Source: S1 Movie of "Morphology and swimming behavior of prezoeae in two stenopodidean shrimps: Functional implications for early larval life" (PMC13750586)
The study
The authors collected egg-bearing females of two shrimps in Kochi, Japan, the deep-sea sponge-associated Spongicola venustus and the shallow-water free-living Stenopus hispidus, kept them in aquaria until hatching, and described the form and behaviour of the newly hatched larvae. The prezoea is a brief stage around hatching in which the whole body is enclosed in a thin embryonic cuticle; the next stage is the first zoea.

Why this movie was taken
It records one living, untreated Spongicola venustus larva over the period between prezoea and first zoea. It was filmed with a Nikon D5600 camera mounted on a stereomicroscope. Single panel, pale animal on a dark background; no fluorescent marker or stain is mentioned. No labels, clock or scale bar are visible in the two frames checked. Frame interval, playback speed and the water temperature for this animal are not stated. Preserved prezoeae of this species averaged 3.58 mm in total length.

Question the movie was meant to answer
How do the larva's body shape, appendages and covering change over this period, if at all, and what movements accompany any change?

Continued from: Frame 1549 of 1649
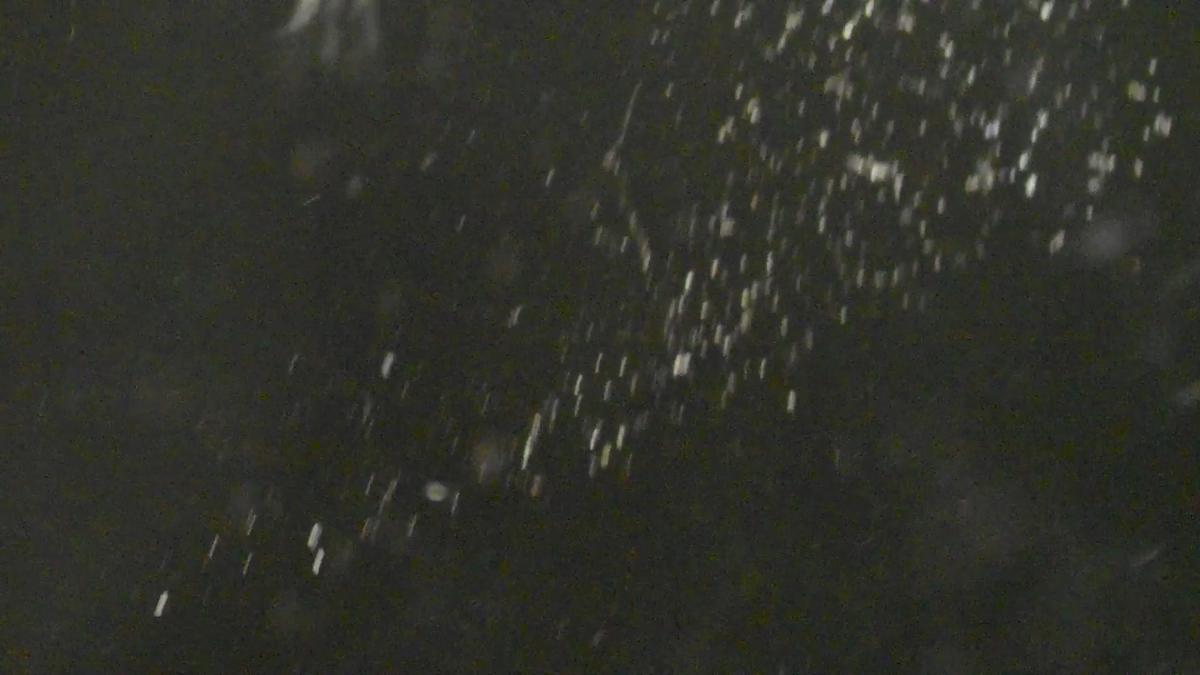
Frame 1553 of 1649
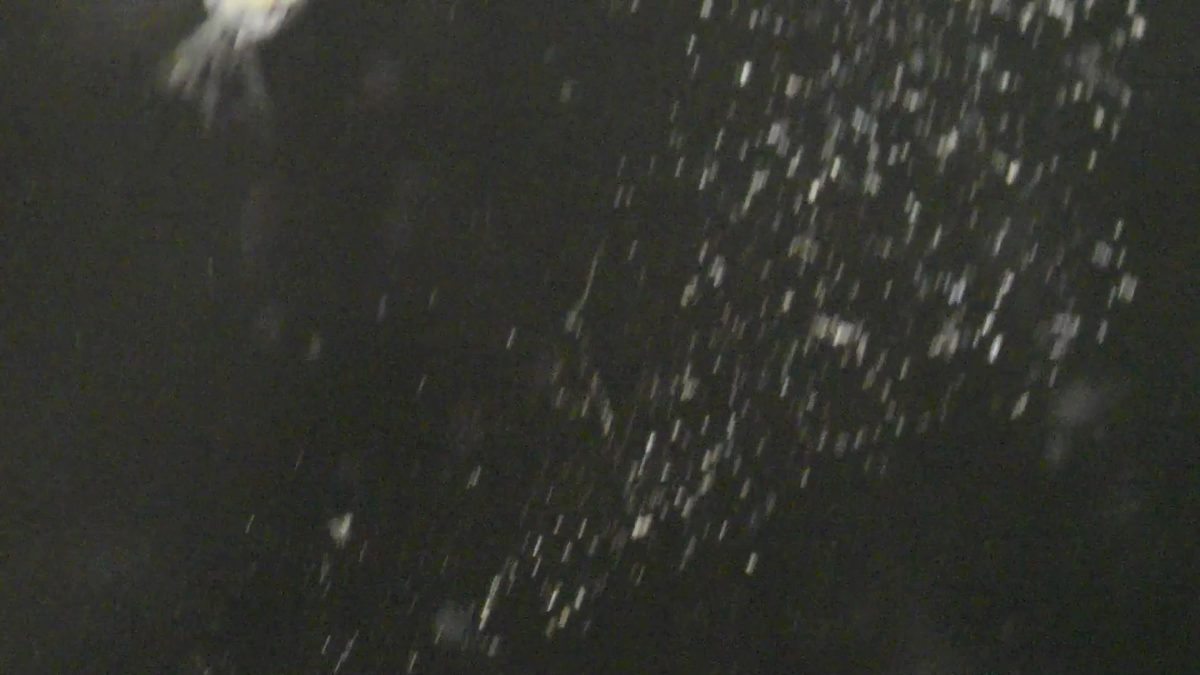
The larva itself comes back into view, head first, its dense, pale, faintly yellowish body leading into a spray of shafts, which settles the last note's doubt: those shafts belong to the animal, not to the shed skin. They diverge from a narrow base at its end, as antennules, antennae and rostrum would, rather than from along the thorax. The yellowish interior is probably remaining yolk, so the animal still carries its own fuel after the molt.

The shafts now form a fan, where they had looked roughly parallel. They may be spreading under muscular control as part of an antennal stroke, though passive bending, slight body rotation or exposure of more of their length would look similar.

The particles streak together with their spacing kept, so dish movement brought the animal back. The larva's shift differs from theirs in both size and direction, so it also moves relative to the dish floor. Swimming, leftover glide or water lagging behind the dish could each cause this. The abdomen remains out of view, so no new tail stroke can be established.

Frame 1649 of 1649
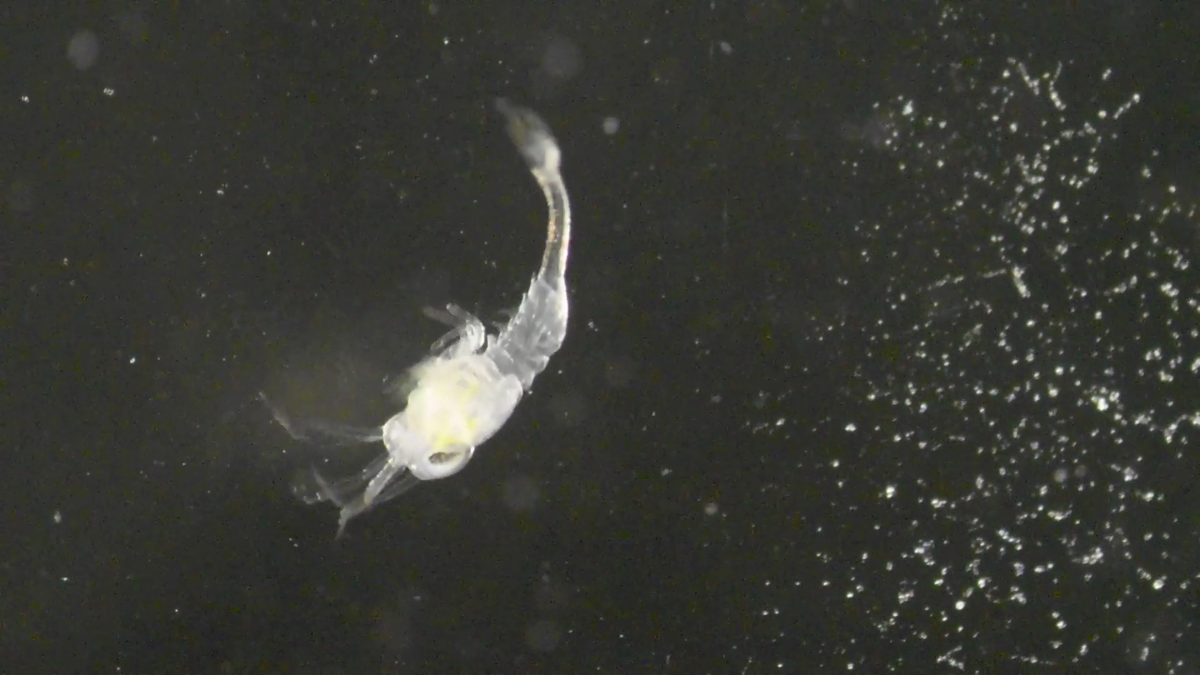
The larva, now a free first zoea, ends the movie resting or slowly posturing rather than tail-flipping. It drifts mostly with the settled particles, then nearly stops. At first it shows its back, with both eyes, a straight abdomen and the telson spread as a fan. It then rolls about its long axis, so one eye comes to dominate, thoracic limbs appear along the underside and the telson turns edge-on. The abdomen's increasing curve toward the limbs probably reflects mild flexor tone, though the roll would also expose a bend already present.

The front appendages spread while the animal barely travels, suggesting active control. A soft haze beside the thorax could be beating limbs, but no rhythm is resolved.

The long shafts of the last frames clearly arise from the head, as antennules, antennae and rostrum do. The opened appendages, broad tail fan and absence of trailing skin support a completed molt, while dense yellow material, probably yolk, remains in the thorax.

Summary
The larva molts from prezoea to what is probably the first zoea, freeing itself from front to back. At frame 1 its limbs lie bundled beneath a head and thorax filled with pale yellow material, probably yolk. Between frames 157 and 449 the rostrum probably unbends from a hoop into a curved spine, most simply through body-fluid pressure, while the abdomen makes small flexions. From about 449 to 850 the abdomen tightens and then holds a sharp bend, probably by flexor tone. Over the same period a pale fringed tip folds away from the pigmented telson, most likely old tail cuticle emptying.

From about 885 to 975 the antennae and thoracic limbs pull out of the covering, leaving a crumpled strand that carries long setae. By 1209 the limbs swing headward and the strand stays with the tail. Two tail flips follow with the skin attached (about 1261 and 1321), after which the skin trails behind a mostly freed telson. By 1509 the telson setae have slid partly out and a third flip carries the larva away from the skin; by 1517 the tail has reset. Another burst follows at 1533–1537. At 1649 the free larva spreads its front appendages and barely travels. No clock is shown, so durations are unknown.

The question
The movie answers the question clearly for the overall change and partly for the movements. The compact, folded larva (frame 1) extends its rostrum (449), frees its antennae and thoracic limbs (about 885–1209), draws out its telson (about 1261–1507) and leaves a separate shed skin (1509–1525). It ends with opened appendages and no trailing skin (1649). Small abdominal bends, a long-held flexion, limb and antennal swings, and two tail flips accompany release; further flips complete or follow final separation.

The covering becomes visible only as it crumples or stretches, so when and where it first splits is unknown. Rhythmic limb swimming is not established, because of blur, dish movement and the animal leaving view. One animal cannot show typical timing.

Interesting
1. Tail flips may be part of the molt, not only swimming. The skin caps the telson before the flips, and trails behind it after the stronger one (1321–1366). The flips are clear; that they strip the skin is a moderately confident reading, because the tail sheath was already emptying slowly before them. High-speed video of the tail, and comparing release when flexion is restrained, would test this.

2. The shed covering carries its own long, curved setae (1001–1209), sitting where the bowed antennae entered the strand, so they may be antennal. In the study's companion recordings, larvae without a projecting rostrum, probably prezoeae, beat their antennae, so such setae could have served as paddles before the molt rather than being vestigial. I am fairly sure the setae are on the skin, less sure of their origin. Electron microscopy of shed skins, and swimming tests with setae trimmed, would help.

3. The larva can tail-flip before the molt is finished and still carries probable yolk (1261–1649). Its escape muscles may therefore work before the new cuticle hardens, while yolk may delay the need to feed. Both interpretations are tentative. Touch-response tests at set times around molting, lipid staining and starvation trials would test them.

